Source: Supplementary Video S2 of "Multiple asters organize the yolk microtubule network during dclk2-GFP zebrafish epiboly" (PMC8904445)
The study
The authors use light-sheet and confocal microscopy to examine how microtubules are arranged around the large spherical yolk cell of zebrafish embryos during epiboly, when cell layers (the blastoderm) thin and spread over the yolk from the animal pole towards the vegetal pole.

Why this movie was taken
It is a drug test of microtubule dynamics. A live dclk2-GFP transgenic embryo (GFP fused to microtubule-binding domains, so signal reports microtubules) was injected with nocodazole, which interferes with microtubule polymerization, in the yolk syncytial layer at the 1000-cell stage, to confine the drug to the yolk. Single greyscale light-sheet view of half the embryo, inside its chorion, lit alternately from two sides. Light refraction by the yolk can leave a blind central region. White arrows were added by the authors to mark positions of interest in the yolk microtubule network. 60 time points, one every 5 min; clock in h:min. Scale bar 100 µm.

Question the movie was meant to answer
What happens to the yolk microtubules, and to epiboly, after nocodazole is injected?

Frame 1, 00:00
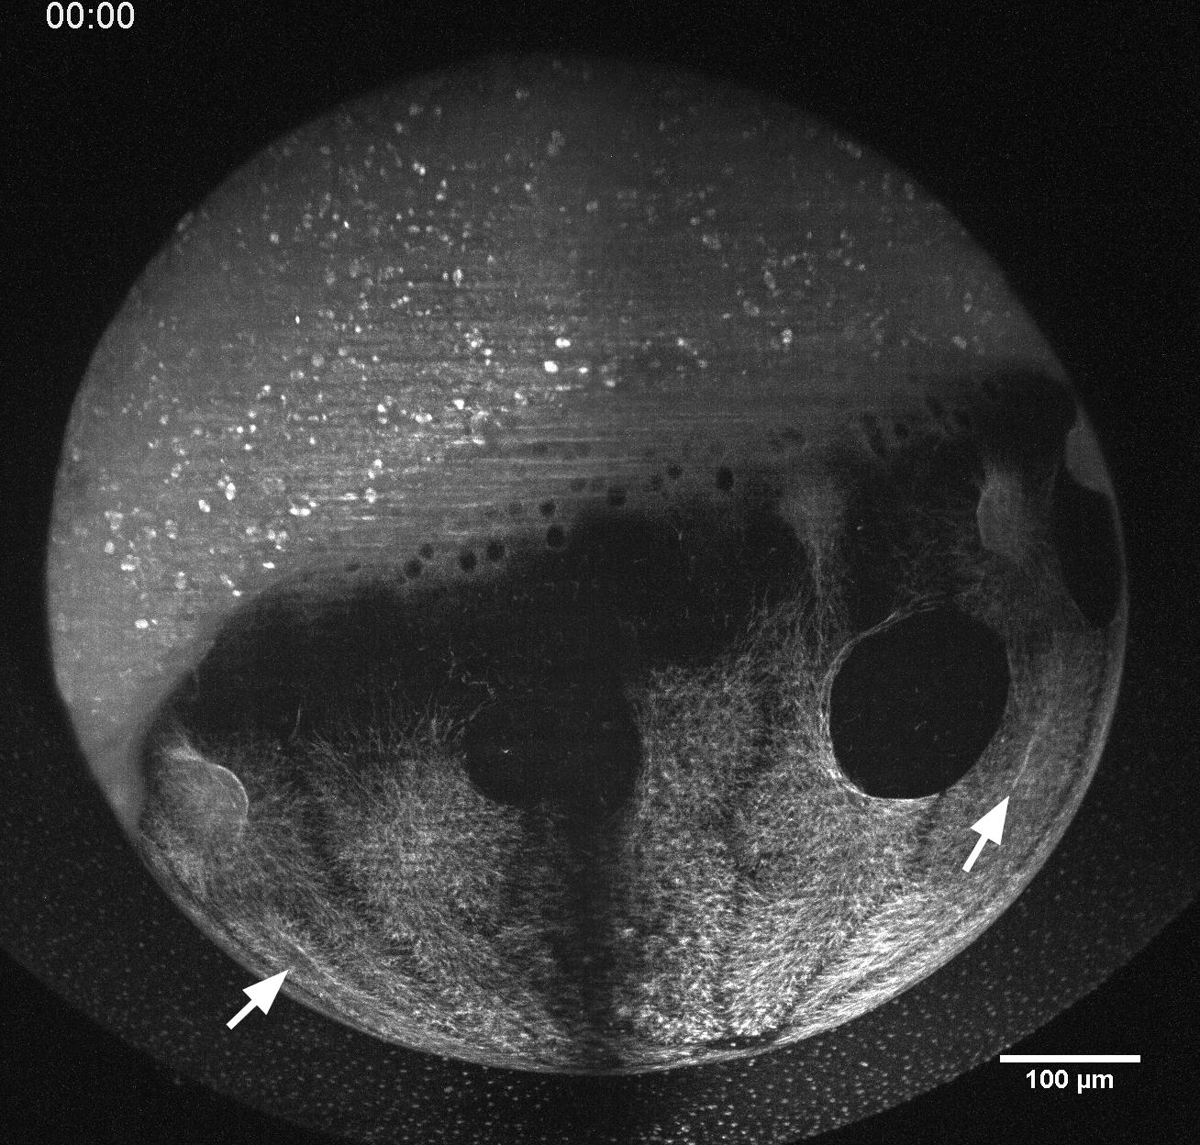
This is a zebrafish embryo in epiboly, with the blastoderm capping a single giant yolk cell. At their junction lies the yolk syncytial layer (YSL), a nucleated belt of yolk cytoplasm that continues vegetally as a thin, nucleus-free yolk cytoplasmic layer (YCL). In wild-type embryos a longitudinal microtubule array runs from the YSL along the animal–vegetal axis, and drugs that disturb yolk microtubules delay epiboly moderately (PMC12912265). Untreated dclk2-GFP embryos already differ: in Videos S3 and S7 the YCL microtubules are grouped into asters, patches of radiating filaments with dark seams between them. The authors' arrows mark such asters here. Nocodazole was placed in the YSL to ask what the array contributes; dclk2-GFP reports the polymer.

A dense vegetal meshwork of microtubules survives, divided by dark seams like those between aster domains, with two arrowed asters seen edge-on as bundles. A broad zone vegetal to the margin has almost no filaments, only sparse curled fibres, and rounded gaps pierce the meshwork; bundled microtubules edge the largest. Nocodazole near its injection site could cause this, but untreated embryos of this line also have filament-poor bands and gaps, so one frame cannot assign it to the drug. The dark stripe and part of the central gap may be the refraction blind zone.

Round GFP-excluding bodies along the margin are probably yolk syncytial nuclei. Compact bright structures in the blastoderm, plausibly mitotic spindles, suggest its cells still divide. The margin lies obliquely, near the equator.

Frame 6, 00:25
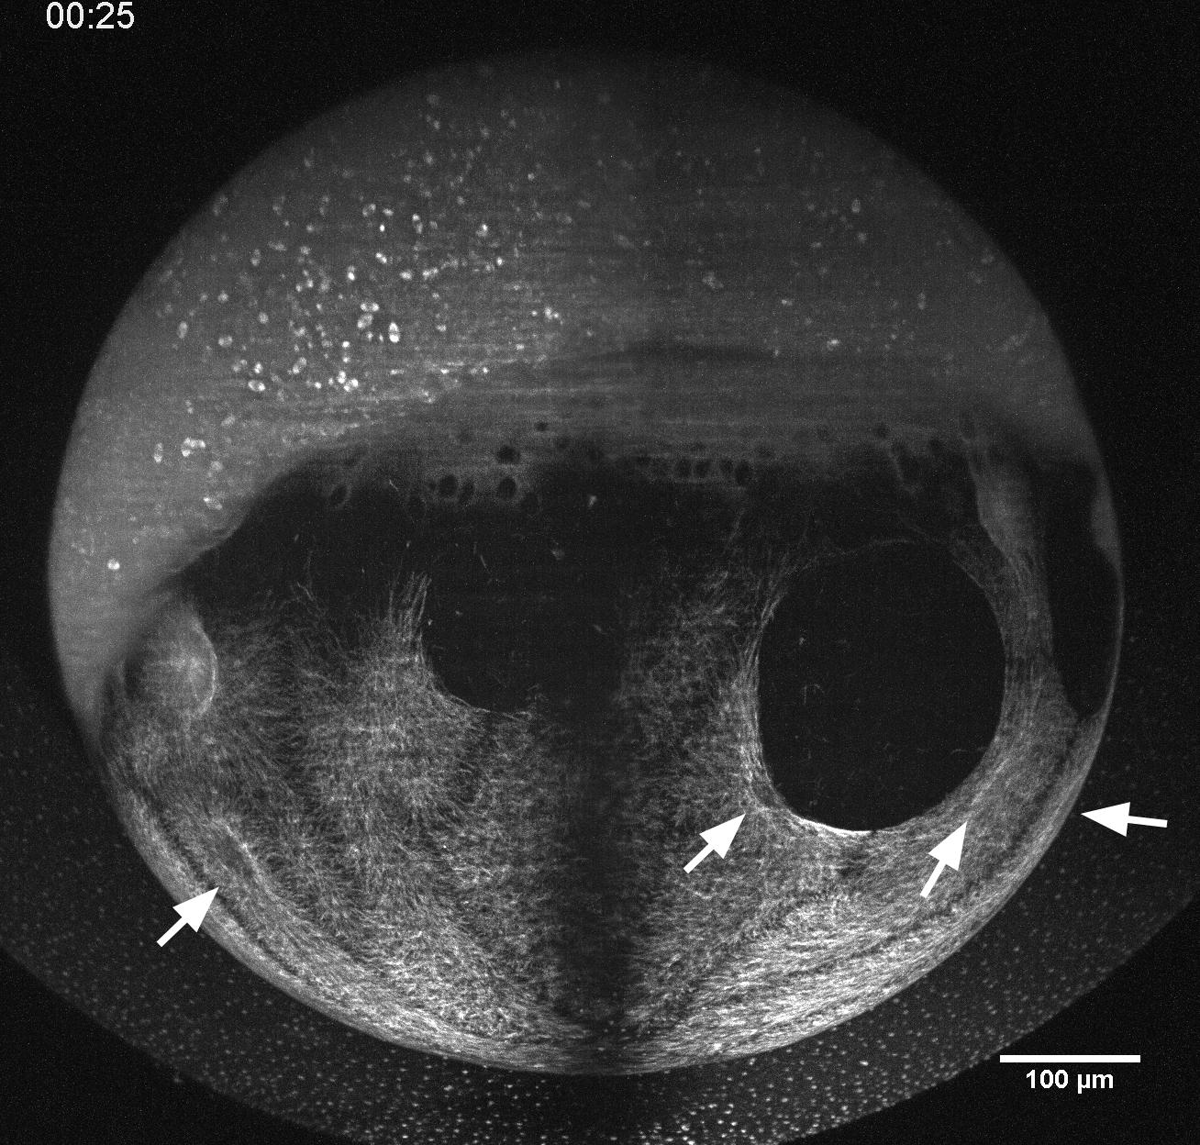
The yolk's microtubule network is failing further. The largest gap grew steadily from about 140 to 200 µm in height, too much for a turn toward the viewer to explain easily. Its rim stays smooth, and filaments beside it lie parallel to the edge, a pattern that suggests the surviving meshwork is under tension and is drawn aside as well as depolymerized; that mechanism is a guess. The filament-rich bridge joining the YSL to the meshwork beside this gap thinned within about 15 minutes, leaving only faint strands. The central gap is at least partly real, because its edge moved with the meshwork while the dark stripe stayed put.

The arrowed aster near the opposite limb now shows an elongated, sparse centre edged by filaments, so yolk microtubules still organize into asters despite the drug.

The whole embryo also rotated: asters, the rounded GFP-filled yolk body and the margin all turned together. The margin's levelling is therefore not epiboly, and no clear advance over the yolk can be read yet. Compact spindle-like structures persist in the blastoderm, consistent with the drug remaining mostly in the yolk.

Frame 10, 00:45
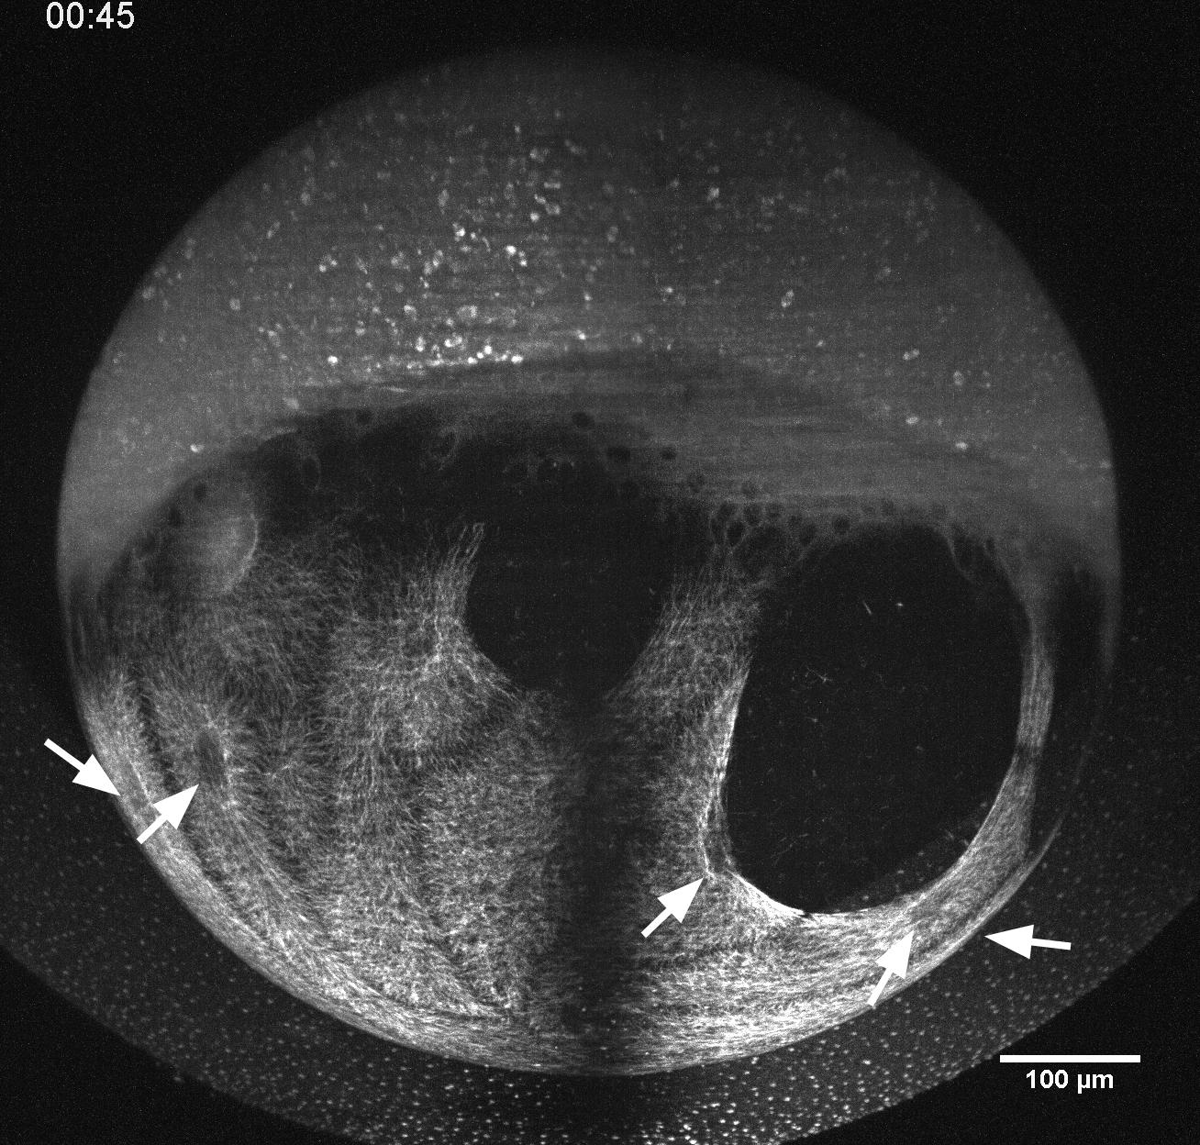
The surviving yolk network is being remodelled into straps under apparent tension as its gaps enlarge. The largest gap lengthened from about 205 to 280 µm; the thin arch of microtubules closing its animal side faded within about 10 minutes, leaving it open to the depleted zone beside the YSL. The meshwork on its far flank narrowed to a strap of parallel filaments. The opposite rim straightened, brightened and is now drawn to a corner at an arrowed aster, where bundles converge, so it is no longer smooth. Depolymerization alone should fade an edge, so this favours displacement and pulling as well, perhaps by contractile yolk cortex (a guess).

Both sides of the central gap now stand clear of the dark stripe, confirming it is real. The aster at the inner arrow near the opposite limb has a distinct dark, filament-edged centre, the form young asters take in an untreated embryo of this line (Video S5).

The embryo keeps tilting, but the rounded yolk body that lay clear of the margin at 00:25 is now bordered by yolk syncytial nuclei. The YSL is therefore probably advancing over the yolk there, the first sign of epiboly.

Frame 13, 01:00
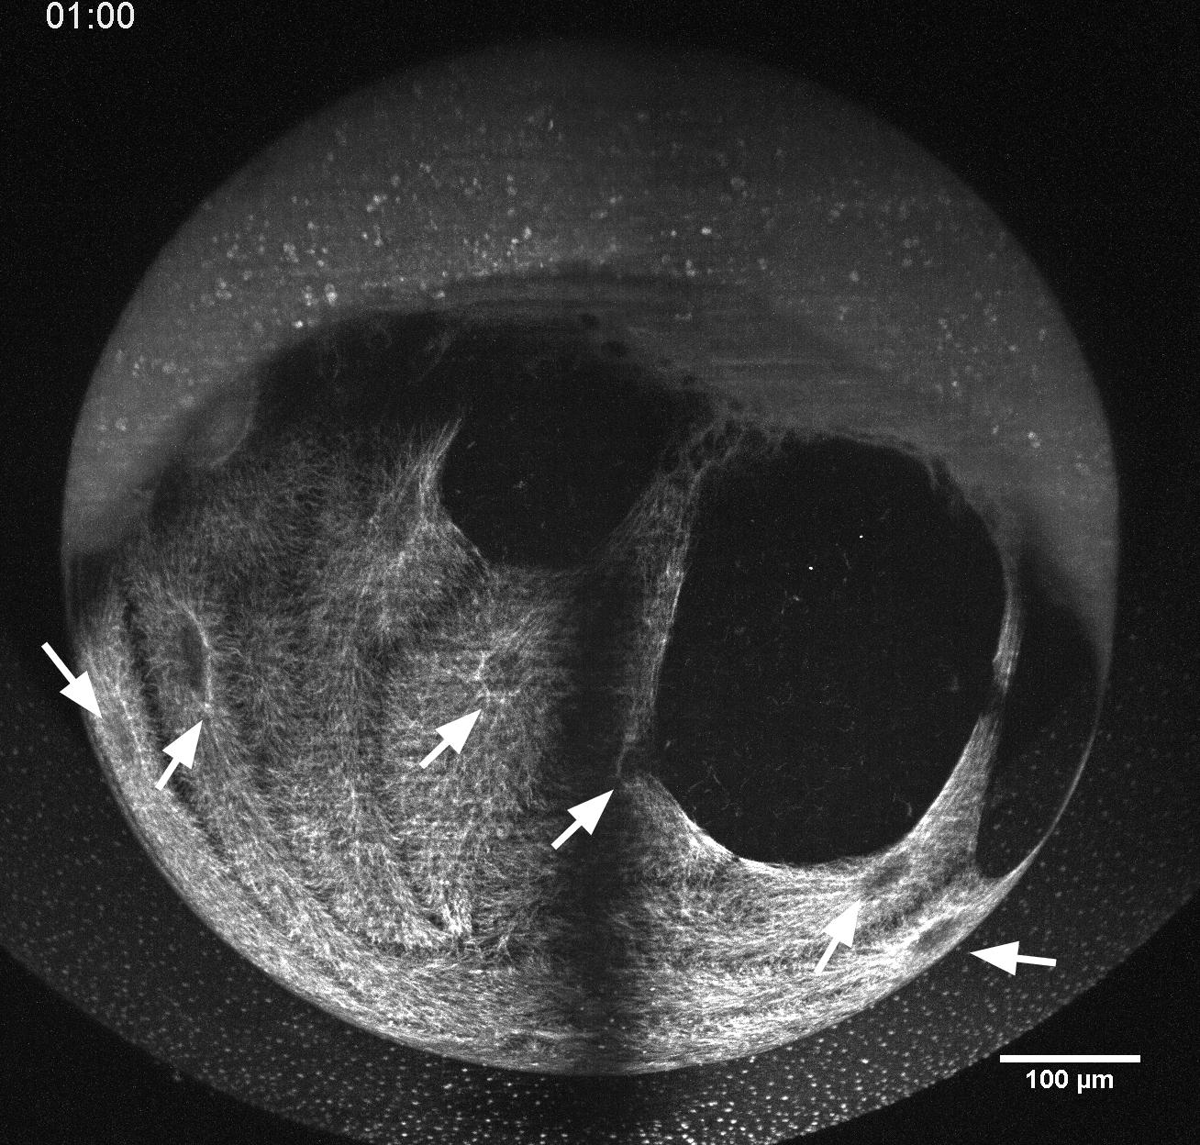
The yolk meshwork is losing its straps beside the YSL while, farther away, its microtubules assemble into more asters. The largest gap widened from about 215 to 250 µm, and the strap between it and the central gap thinned. At the strap's vegetal corner, microtubules gathered into a bright focus at an arrowed aster within 10 minutes, then dwindled to a thread, though the refraction stripe hides part of its base. The far-flank strap also narrowed, with a sparse waist that travels with it.

The aster centre near the opposite limb lengthened from roughly 50 to 75 µm and gained a filament-lined rim. In the face-on meshwork, filaments that showed no pattern at 00:45 converged into a star with a small clearing beside it: an aster has formed. In an untreated embryo of this line (Video S5) an aster likewise begins as a rounded, filament-poor centre opening in dense meshwork, so these clearings need not be drug damage. They also show that nocodazole has not stopped microtubules from rearranging.

The margin and landmarks still turn animalward together, but blastoderm haze now covers about half of the rounded yolk body, so the blastoderm is advancing over the yolk at that limb.

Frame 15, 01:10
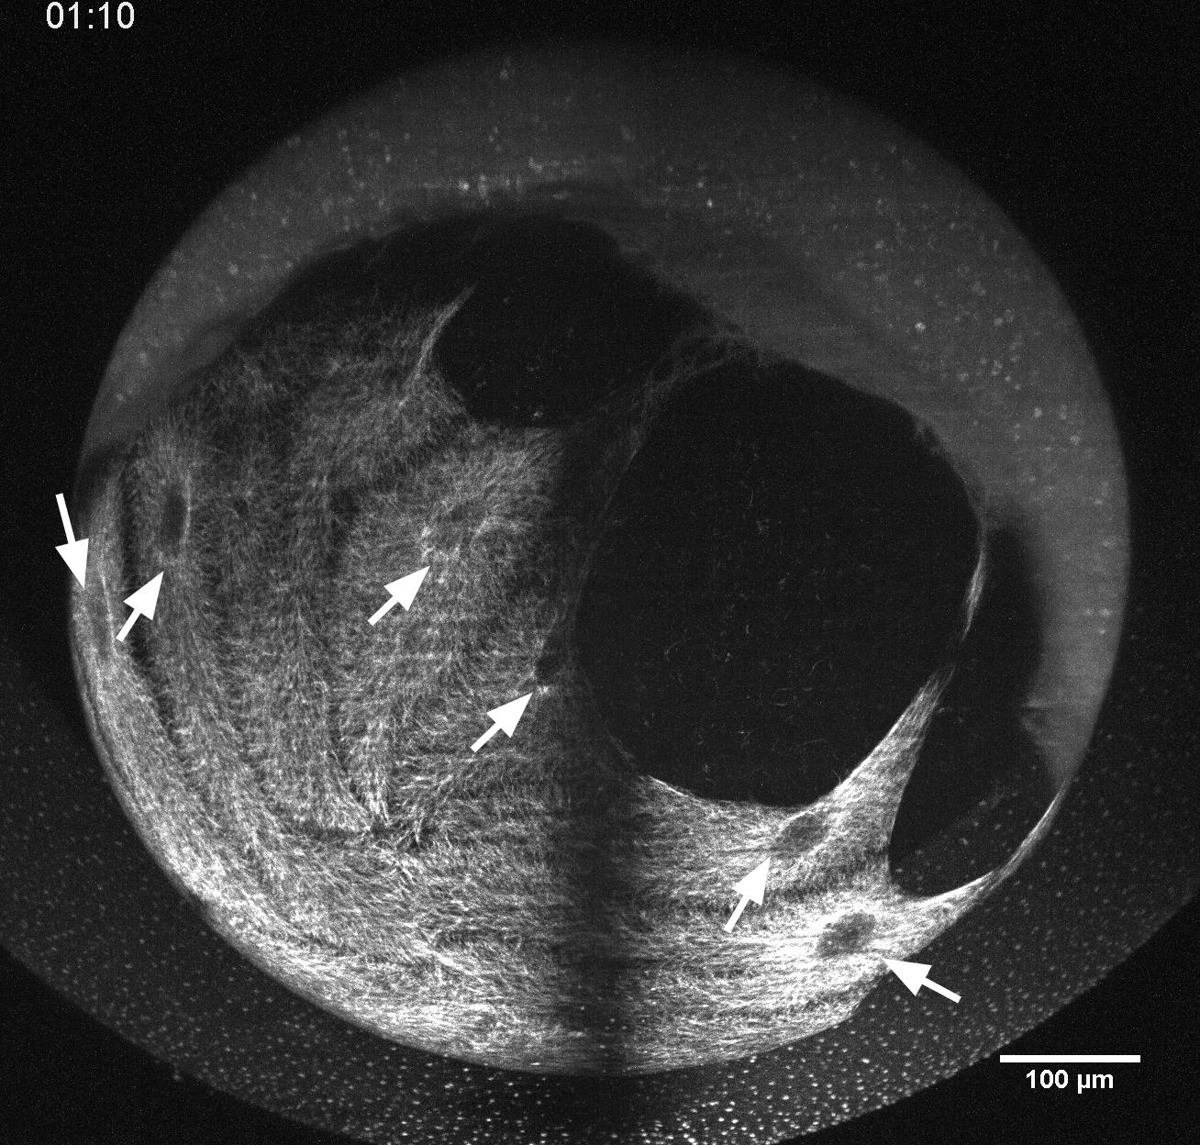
The large gaps keep spreading while the aster centres remodel without tearing open. The largest gap widened from about 250 to 290 µm (some of this is turning toward the viewer). The strap beside the central gap has thinned to faint strands even outside the refraction stripe, and the arrowed aster near its base shows a small opening with a bright filament focus. The far-flank strap tapers almost to separation at its waist.

The newest aster briefly encircled a rounded clearing, then its rim loosened and filaments again blurred the centre. The elongated aster centre near the limb shortened from about 75 to 50 µm, partly as it turned away. Filaments are therefore still rearranging within asters; residual polymerization or sliding could explain it.

Near the vegetal side of the largest gap, two more arrowed asters appear as sparse, filament-edged centres about 40 µm long, made more visible by rotation.

The rounded yolk body has almost vanished beneath the blastoderm, so epiboly has advanced at that limb. Allowing for tilt, the margin now encircles the yolk at about 60–65% of the animal–vegetal axis, against about 50% at the start, with an uncertainty of several percent.

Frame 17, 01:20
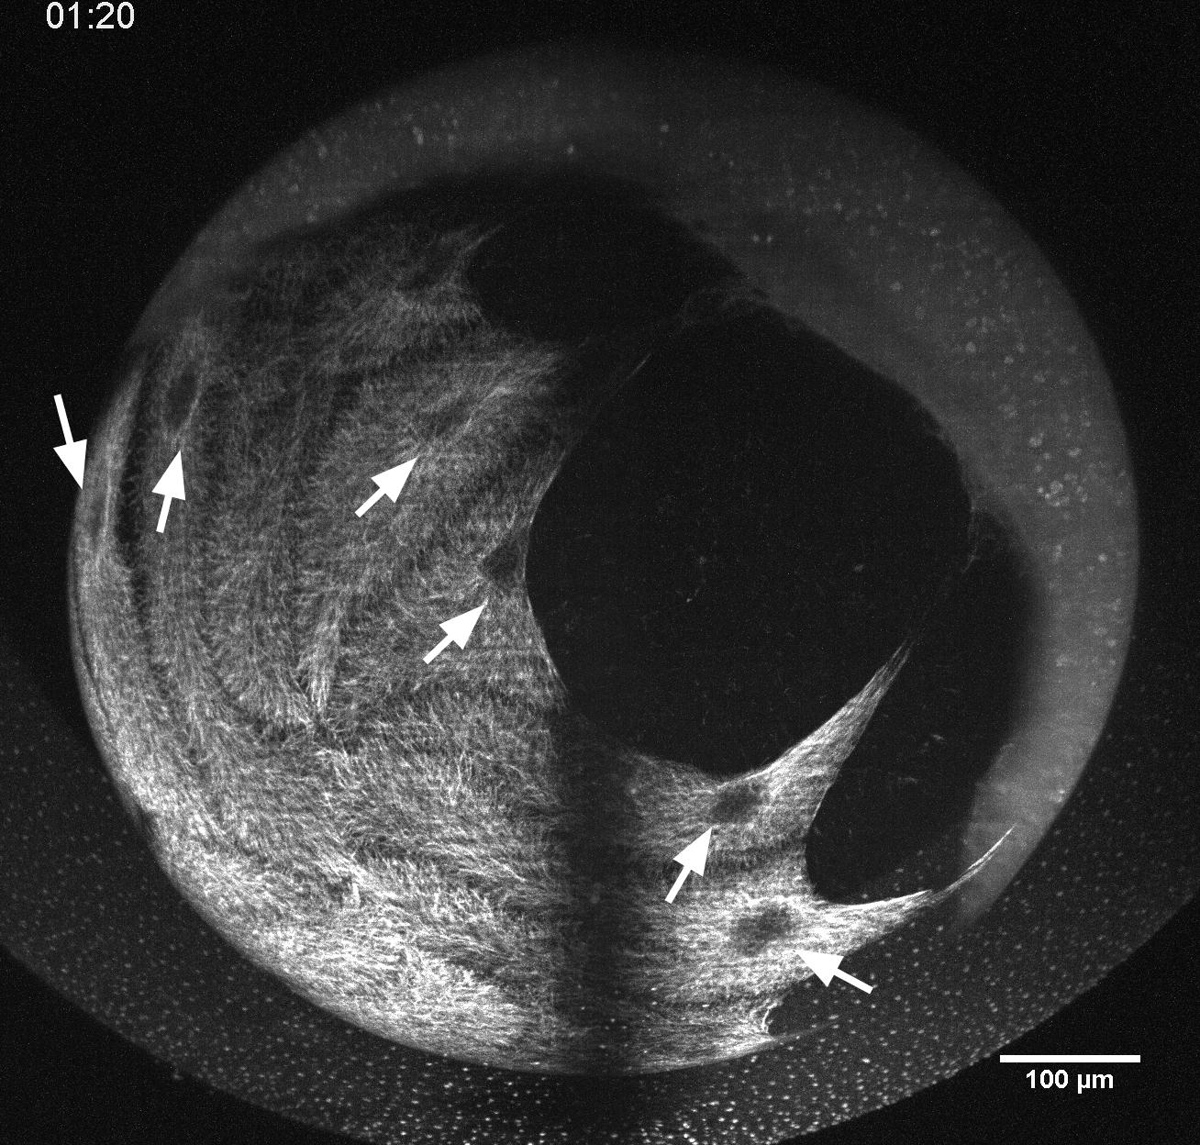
The yolk network's links to the margin are down to threads. The far-flank strap has lost its dense part at the waist, leaving a tapered vegetal stub, a faint thread beyond its tip and a few dim strands by the YSL. The largest gap now opens into its neighbour except for that thread. The tip stays straight and pointed rather than recoiling far, so the microtubules probably thinned gradually within yolk cortex that still holds the remnant; a snapping cable is less likely. The strap beside the central gap is down to a single fine thread.

The small aster centre beside the largest gap now abuts it, separated by only a thin filament rim. The two vegetal aster centres stay about 40–50 µm long with blurring rims, and the newest aster is now an oblique streak of aligned filaments. Aster centres thus keep their size while the free-edged gaps grow, which suggests that different processes make them.

Another frayed edge has rotated into view at the vegetal limb. The margin rises on one side and drops on the other: mainly embryo roll, with no separate advance readable in this interval.

